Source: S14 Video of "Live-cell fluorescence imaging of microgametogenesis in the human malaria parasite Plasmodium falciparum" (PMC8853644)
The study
The authors develop a way to film live male sexual-stage parasites (microgametocytes) of P. falciparum, strain NF54, as they turn into male gametes (microgametes), using commercial dyes and a widefield microscope. Cultured mature gametocytes are kept at 37°C, then activated by adding them to a xanthurenic-acid medium at room temperature (21°C), which mimics the mosquito midgut.

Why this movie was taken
It is one of several examples of the late stage called exflagellation, when microgametes leave the parent cell, about 15 min after activation. No drug treatment is mentioned for it. Magenta is SiR-tubulin, a live dye that binds microtubules, including those of the axonemes (the microtubule cores of the gametes); host red cells and DNA are not shown. Single panel, one focal plane (2D), 100x oil objective, frames taken with no delay between them, 214 frames. Structures can move out of focus. No clock or scale bar is visible in the two frames checked; frame interval and pixel size are not stated.

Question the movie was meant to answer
How do the labelled microtubule structures look, and how do their shape and position change over time, at this stage?

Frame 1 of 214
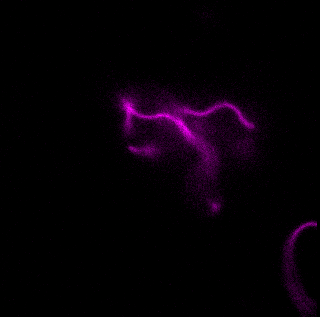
The microtubule cores of male gametes are extended and bent into waves, which fits a microgametocyte already in exflagellation. In *P. falciparum*, cooling and xanthurenic acid signal arrival in the mosquito midgut. The male cell then replicates its genome three times within minutes and assembles eight axonemes in its cytoplasm from basal bodies, without the intraflagellar transport most cilia need. Dynein slides the doublets of each 9+2 axoneme to bend it, and beating helps each gamete pull free with a haploid nucleus and swim to a female. SiR-tubulin reports only the microtubules here, so the movie tests how these axonemes move and whether they separate; nuclei and the host red cell go unseen.

At least two long axonemes lie close together, one carrying a clear S-shaped bend, and shorter segments lie nearby. Some segments blur and fade where they leave the focal plane, so the short pieces may be parts of the same axonemes, and gametes cannot be counted. Signal is strongest where filaments meet at one end, perhaps a shared attachment to the parent cell or simply overlap. A separate arched filament at the field's edge is probably another gamete, free or attached elsewhere. One frame cannot show beating, only shapes consistent with it.

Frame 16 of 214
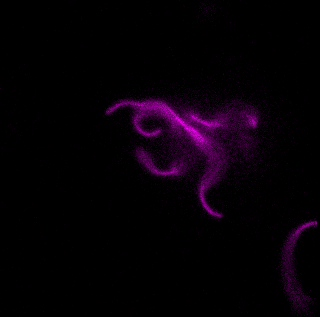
The axonemes are beating, but the gametes have not pulled free. Their outer ends swing and re-bend between sampled frames, with bends reversing direction, as expected of dynein-driven sliding, while the brightest stretch in the middle of the group keeps its place and slant. That stretch is probably where several axonemes lie side by side, held by the parent cell or its residual body, so force goes into flexing the arms rather than swimming.

This corrects my first note: the bright meeting point at one end was a crossing, because it opens into separate tips, one now tightly curled. The lower arm passes from a blurred spot to a sharp hook as it moves through the focal plane, so its apparent lengthening is not growth. The arched filament at the field's edge barely moves, which rules out stage drift as the source of the motion; it may be immotile or trapped, perhaps against an unseen red cell.

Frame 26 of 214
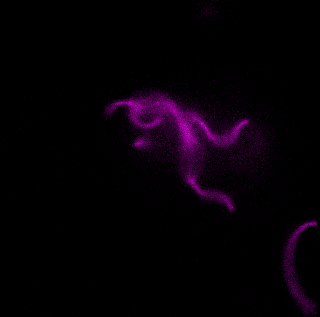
The gametes stay tethered and beat independently: each arm bends on its own schedule, as expected if every axoneme's dyneins generate their own oscillation. The arm on the far side of the group from the curled tip is the most active. It rises into an arch, then flips to a deep trough within about two frames, so sampling may be too sparse to give its beat rate. The curled arm instead holds its coil for several frames, loses it, and is curved again now, perhaps a slow or stalled beat. The short segment reverses from a cup to an arch, then shrinks to a spot, most likely because it tilted out of focus.

The shared shaft has now steepened and blurred, so the anchor pivots under the arms' pull, and my earlier "keeps its slant" held only briefly. Just before this, the shaft ran continuously into the lower arm, which supports a bundled origin, although one axoneme passing through would look the same. No gamete visibly detaches.

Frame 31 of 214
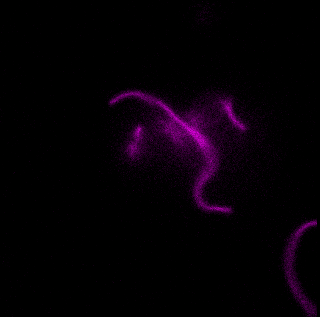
The tethered gametes keep beating, and the arm beyond the shaft now shows a regular rhythm: it returns to a deep trough about every four frames, so one beat cycle probably spans that long. The lower arm's shapes recur less clearly, at nearer three frames, which fits my earlier "own schedule"; faster beats between frames could still be hidden. In the arm beyond the shaft, an arch near the anchor appears farther out one frame later, so dynein-driven bends travel toward the free end. In P. berghei the basal body leaves the parent cell first [PMC10719364], so the free end may be the axoneme's base, and this need not be base-to-tip travel. By now only that end is in focus, so its isolation is not breakage or release.

The shaft has swung back to its slant, so the anchor yields and recovers. The upper arm, shaft and lower arm again form one smooth S, as they did three frames earlier. This could be one long axoneme held mid-length or two overlapping; the thicker, brighter middle slightly favours overlap. The formerly curled arm shows as two pieces, then one, probably because it crosses the focal plane at changing points.

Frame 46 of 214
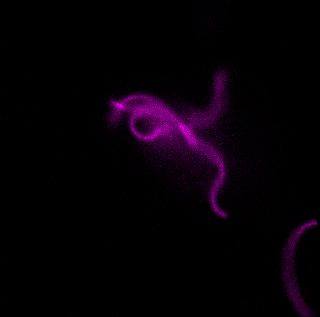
The gametes stay tethered and keep beating, and the formerly curled axoneme now bends into a tight loop against the upper part of the bundle. Its short pieces lengthened into a hook, receded, then reappeared beside the upper arm and closed into a ring. Its return limb merges with the haze around the shaft, so it probably joins the same anchor, though overlap in one focal plane could also close a ring. A gamete whose free end is blocked or stuck would coil like this as its dyneins keep sliding doublets; a large bend in a free axoneme is the alternative.

The arm beyond the shaft is now traceable to the shaft in several frames, swinging from a downturned arch to an upturned tip, which strengthens the shared-attachment reading. The lower arm keeps nearly the same S over the last few samples while that arm re-bends, so the axonemes beat independently. The bright spot at the upper tip is probably a crossing with a blurred segment. No gamete visibly leaves.

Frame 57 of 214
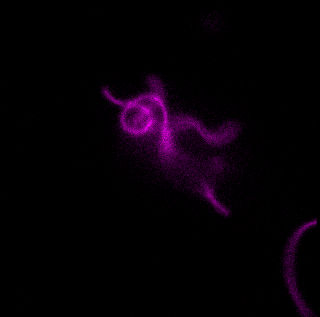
The gametes remain tethered and keep beating, but one axoneme now stays coiled while its neighbours re-bend. Its ring keeps about the same size in every sampled frame. Shortly after the last note it opened into a hook, with one limb running back beside the upper arm toward the shaft and the other ending freely. This favours one coiled axoneme over my overlap reading. A normal travelling bend should have moved on, so this gamete is probably stalled, stuck or confined by unseen membrane; it could also have not yet uncoiled from the parent cell. The ring's denser interior now could be a further turn or a crossing filament.

The upper tip repeatedly joins two strands, then shows a clear tip plus a blurred stub nearby, so at least two axonemes probably lie there. The arm beyond the shaft swings from upturned to a wave. The shaft steepens again, while the lower arm's isolated tip is probably still joined through out-of-focus haze. No release is visible.

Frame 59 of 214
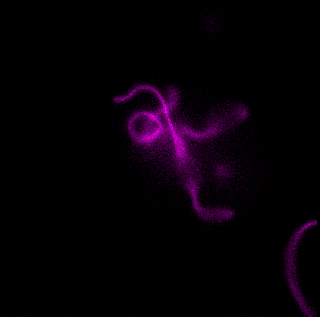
The tethered gametes keep beating, and the upper arm gives a clearer view of a bend travelling outward from the anchor. Its arched crest moves away from the shaft over these frames, while the dip ahead of it almost runs off the free end, as expected when dynein sliding propagates along an axoneme. SiR-tubulin does not show which end of the axoneme is anchored.

As that arm lifts away, the coil stands alone as a closed ring of much the same size, so the arm crossed the ring rather than forming part of it. The strand briefly seen across the ring has faded, and a faint link now points from the ring toward the blurred stub, perhaps the coiled axoneme's other end.

Ring and shaft shift the same way while the filament at the field's edge barely moves, so both are probably held by one parent body being tugged by the beating arms. The lower arm, now sharply kinked, is again traceable to the shaft, confirming that its isolated tip was not released. No gamete detaches.

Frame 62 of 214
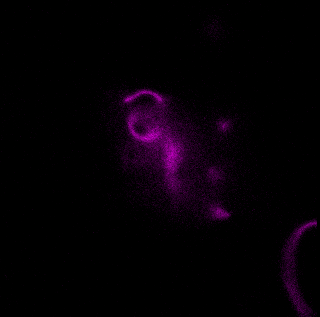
The tethered gametes keep beating, now swinging the parent body and the anchored ends of the arms through depth. The shaft blurs and returns faint and nearly upright, while the arm tips stay visible and the field-edge filament changes little, so the whole field has not simply lost focus. The arm beyond the shaft first carries its dip outward, with the tip curling up, as in a bend travelling from the anchor to the free end; it then leaves only a spot in focus. The lower arm likewise shrinks to its tip without visible release.

The upper arm loses the dip at its free end, but its crest advances little and its curve flattens, so that bend slows or turns out of plane.

The coil persists despite this tugging. A strand briefly crosses it again; it could be another turn or an overlying axoneme. As its far rim blurs, the lower rim runs toward the shaft, favouring a shared anchor.

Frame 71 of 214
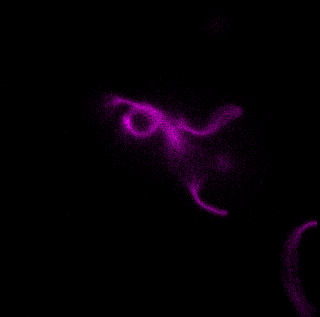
The gametes remain tethered and beating, and the case for one shared anchor is now stronger. The lower arm, then the upper arm, then the arm beyond the shaft can each be followed into the same central haze. Three branches at one site mean that at least two axonemes meet or cross there, so a single long axoneme, which I had considered, cannot explain the whole group. The haze spreads and sharpens again as the parent body rocks through depth.

The coiled gamete is not simply stalled. Its ring keeps nearly its size, but a short tail twice swings out from the ring's outer side, about four frames apart, and withdraws or leaves focus between. Dynein probably still bends the free part of this axoneme while the looped part is held.

The arm beyond the shaft deepens its trough and sweeps its tip most widely, at a similar pace. The upper and lower tips shift much less while the lower arm straightens and re-hooks. Those tips may be stuck to glass or an unseen red cell, as exflagellating gametes are known to adhere to red cells. Late in the interval the upper arm drops its arch and flattens onto the coil. No gamete detaches.

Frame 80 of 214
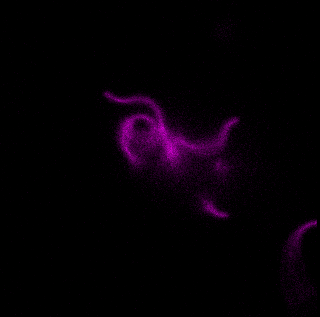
The coiled gamete keeps its loop while its free tail beats. The tail swings out from the ring's outer side, withdraws or leaves focus, and is out again now, curving around the ring's far side. In between, the closed outline is lost for about three frames, leaving an arch, then a nearly straight segment toward the base of the shaft. A small blurred ring then returns at much the same place. The loop therefore probably tilted through the focal plane or flexed briefly, rather than unwinding. A gamete whose middle is held would look like this, with dynein still bending the part beyond.

The arm beyond the shaft keeps beating: its trough lies near the anchor, then farther out a frame or two later, so bends again travel toward the free end. Similar shapes recur about four frames apart, as before. The upper arm rises off the coil into a clear S while its tip shifts little, and the lower arm's visible tip also stays in place, so both may still be held. No gamete detaches.

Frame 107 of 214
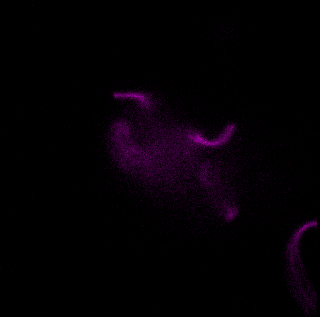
The coiled gamete stays looped while its parent body rocks through depth. A ring shows again and again at much the same place, twice with the free tail swung out below it. Between these views it becomes a bright bar, an arch, a compact spot or, now, a diffuse crescent. A coil tilted through one focal plane would give this series, and the ring's return argues against steady unwinding. The tail's excursions suggest that dynein still bends this axoneme's free part, so some flexing of the loop itself cannot be excluded.

The parent body has probably been swung out of focus: the shaft dissolves into haze while arm tips stay sharp. The field-edge filament's lower limb looks narrower and more curved, so a small focus shift may contribute.

The arm beyond the shaft still beats most strongly, cycling between a raised arm and a trough about every four to five frames. The upper and lower tips keep nearly their places as their arms flex, strengthening the idea that they are held. The lower arm again traces back toward the shaft midway, and no gamete visibly detaches.

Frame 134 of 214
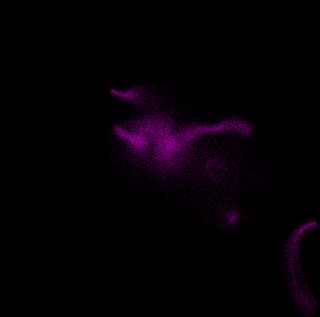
The gametes remain tethered, and the coiled one is now mostly seen on its side as the parent body rocks. It first appears as an arch reaching the shaft, where the upper arm and the arm beyond the shaft also converge. That gives the clearest view yet of several axonemes sharing one anchor. It then passes through bars and compact bright segments, probably a coil seen edge-on, and a blurred closed ring shows twice just before this frame. The coil has therefore not opened for good. A short limb beside it, now on the side facing the upper arm, appears and vanishes every few frames, probably its free tail still bending.

The lower arm again runs continuously from the shaft, yet its tip hardly shifts, strengthening the idea that this end is held. The arm beyond the shaft keeps beating, alternating between a trough and a raised arm, and now extends farthest, almost straight to a downturned tip. The upper arm changes its shape more slowly than at the start. No gamete visibly detaches.

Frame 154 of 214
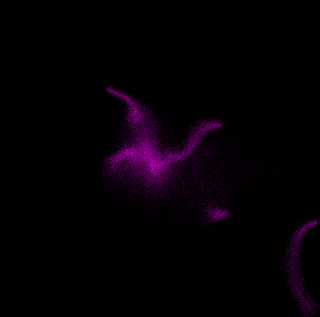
The tethered gametes are still beating, and their pull has probably displaced the parent body. The axonemes' meeting point moves away from the upper tip by about one coil width, so the upper arm becomes a longer, steeper limb that can be followed into the anchor. The upper tip slides outward by about half that distance midway and largely returns. It is therefore not rigidly fixed, though it still moves less than the anchor; tilt through depth also changes visible length.

The coiled axoneme shows a clear ring beside the anchor in several early frames, with a short limb or spot, probably its tail, on its outer side. The parent body then leaves focus altogether, and as it returns the coil shows only an arch running into the anchor. The arch is probably one rim of the same coil, tipped through the focal plane, although real bending could contribute.

The arm beyond the shaft alternates between a downturned and an upturned end every four to five frames, its tip drawn inward with the anchor. The lower arm shows little more than its tip, which shifts slightly; its link is out of focus, so release cannot be inferred.

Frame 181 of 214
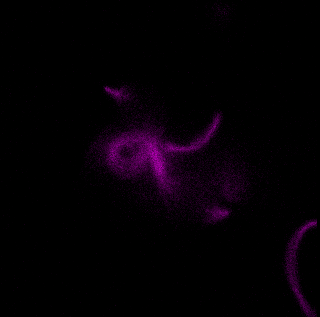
The gametes remain tethered and beating, with their parent body swinging through depth. The upper arm first runs unbroken into the shaft, and a short hooked strand appears beside it for several frames, probably the coiled axoneme's tail or a further axoneme crossing. The anchor then blurs almost entirely while arm ends stay visible, and the upper arm's inner end becomes a bright spot, probably because it turns steeply along the viewing axis. The shaft later returns sharp, leaving only the upper arm's tip in focus.

The coiled axoneme appears as an arch, then a faint ring, and after the blur as a clear ring that blurs and returns at much the same place and size. This strengthens the view that the arch was one rim of a persistent coil. That gamete may be stuck or still confined.

The arm beyond the shaft ends in a similar upturned curve in several late samples. It still rises and dips between them, but its cycle now takes about five frames, so its beat may be slowing. The upper and lower tips still hold position, as if attached, and no gamete visibly detaches.

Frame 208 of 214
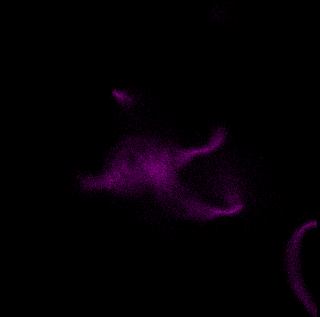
The gametes are still tethered, but their beating is running down. The arm beyond the shaft flips from an upturned curve to an S and back twice, about eight frames apart, where one cycle took about four earlier. It then kinks steeply, relaxes into a wave and hardly changes. The upper and lower arms also change much less from frame to frame than at the start, while the still filament's own variation stays constant, so fading or focus alone does not explain it. Male gametes of P. berghei can beat fast, slowly or not at all, and stop after prolonged beating [PMC4150949]; energy shortage or light damage could both act here.

The coiled gamete still moves a probable tail. A short limb leaves the coil's outer side near the upper arm early on, shows repeatedly there and farther round, and ends as a longer limb pointing away from the anchor. The ring itself fades into haze, so uncoiling cannot be inferred; another axoneme crossing is possible.

The lower arm again runs continuously from the shaft. Its tip hooks and shifts slightly outward beside a blurred spot, either its own end folded back or an out-of-focus axoneme. The upper tip only jitters.

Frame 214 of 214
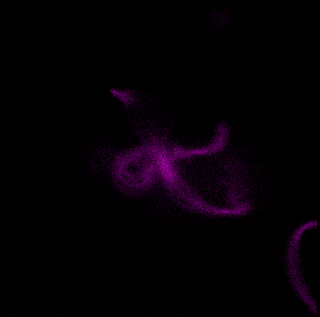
The film ends with the gametes still tethered and beating weakly: none pulls free. The coiled gamete's tail, if it belongs to that coil, is the liveliest part. It separates from the haze as a sharp curved limb, blurs to a spot and is gone within about three frames, so it swung away or left the focal plane. The ring then emerges from the haze beside the anchor, showing that its fading was defocus and not uncoiling. That axoneme is probably stuck or still confined by the parent body.

As the parent body swings back into focus, the shaft sharpens and again runs unbroken into the lower arm, whose folded end blurs while its tip extends slightly outward. The arm beyond the shaft keeps its upturned curve without reversing, only tightening the bend near its tip. Its earlier reversals took only a few frames, so its beat has slowed or nearly stopped. The upper tip holds position, with a faint link toward the anchor.

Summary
A male gametocyte that senses the mosquito midgut replicates its DNA and builds axonemes in its cytoplasm. Dynein then bends these axonemes so that gametes can pull free. This movie starts with exflagellation under way (frame 1), and times can be given only as frames because the interval is unknown. SiR-tubulin shows several axonemes converging on a shared anchor, probably the parent body, most clearly at frames 71, 134 and 214. The arm beyond the shaft beats most strongly, cycling about every four to five frames until roughly frame 165. Its bends travel outward from the anchor to the free end (frames 31, 59 and 80). One axoneme coils by frame 46; its ring fades and returns until the end, while a short tail swings beside it (frames 80 and 208). Beating then weakens: the same arm takes about eight frames per cycle near frame 190 and barely changes by frame 214. The anchor and ring shift by nearly two coil widths across the field while the upper tip moves less, as expected if beating tugs the parent body. No gamete visibly detaches by frame 214.

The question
The movie answers this partly. The labelled microtubules form long, thin, flexible axonemes that look wavy, hooked, arched or coiled. Their shapes change from frame to frame early on and slowly at the end, while their anchored ends stay gathered. Frames 1, 46 and 71 show the changing arms, 46, 71 and 214 show the coil, and 71, 134 and 214 show the shared anchor. The anchor's displacement is clearest between frames 46 and 214. At least four arms, including the coil, can be told apart, and a blurred spot beside the lower arm is probably a further axoneme. Exact axoneme number, full length, beat rate per second and release cannot be settled: one focal plane hides segments, as at frame 134, and no time or length scale is given. Nor is it shown which end of each axoneme is anchored; in P. berghei the basal body leaves first [PMC10719364]. Without DNA or membrane labels, the parent body is inferred and successful gamete formation cannot be judged.

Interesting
First, one axoneme stays looped while its tail and its neighbours beat, and its ring moves with the anchor. It may be confined by parent or red-cell membrane, or stuck partway along. I am fairly sure the coil persists, but unsure why. Fast volumetric imaging with membrane and DNA labels would distinguish these.

Second, all arms slow down by the end, well beyond what the nearly still filament at the field's edge shows. Another exflagellating cell filmed the same way also slows. The gametes may be using up their energy supply, which is glycolytic in P. berghei [PMC4150949], or suffering from light. I am confident of the slowing, not of its cause. Filming at lower light, or in pulses, would separate the two.

Third, from about frame 60 the upper tip moves less than its arm and anchor, and the lower tip shifts only modestly. These ends may adhere to glass or unseen red cells, giving the beating something to pull against. The upper tip still slides somewhat, so I am only moderately sure that it is held. Labelling red cells, or comparing coated glass with and without them, would test this.

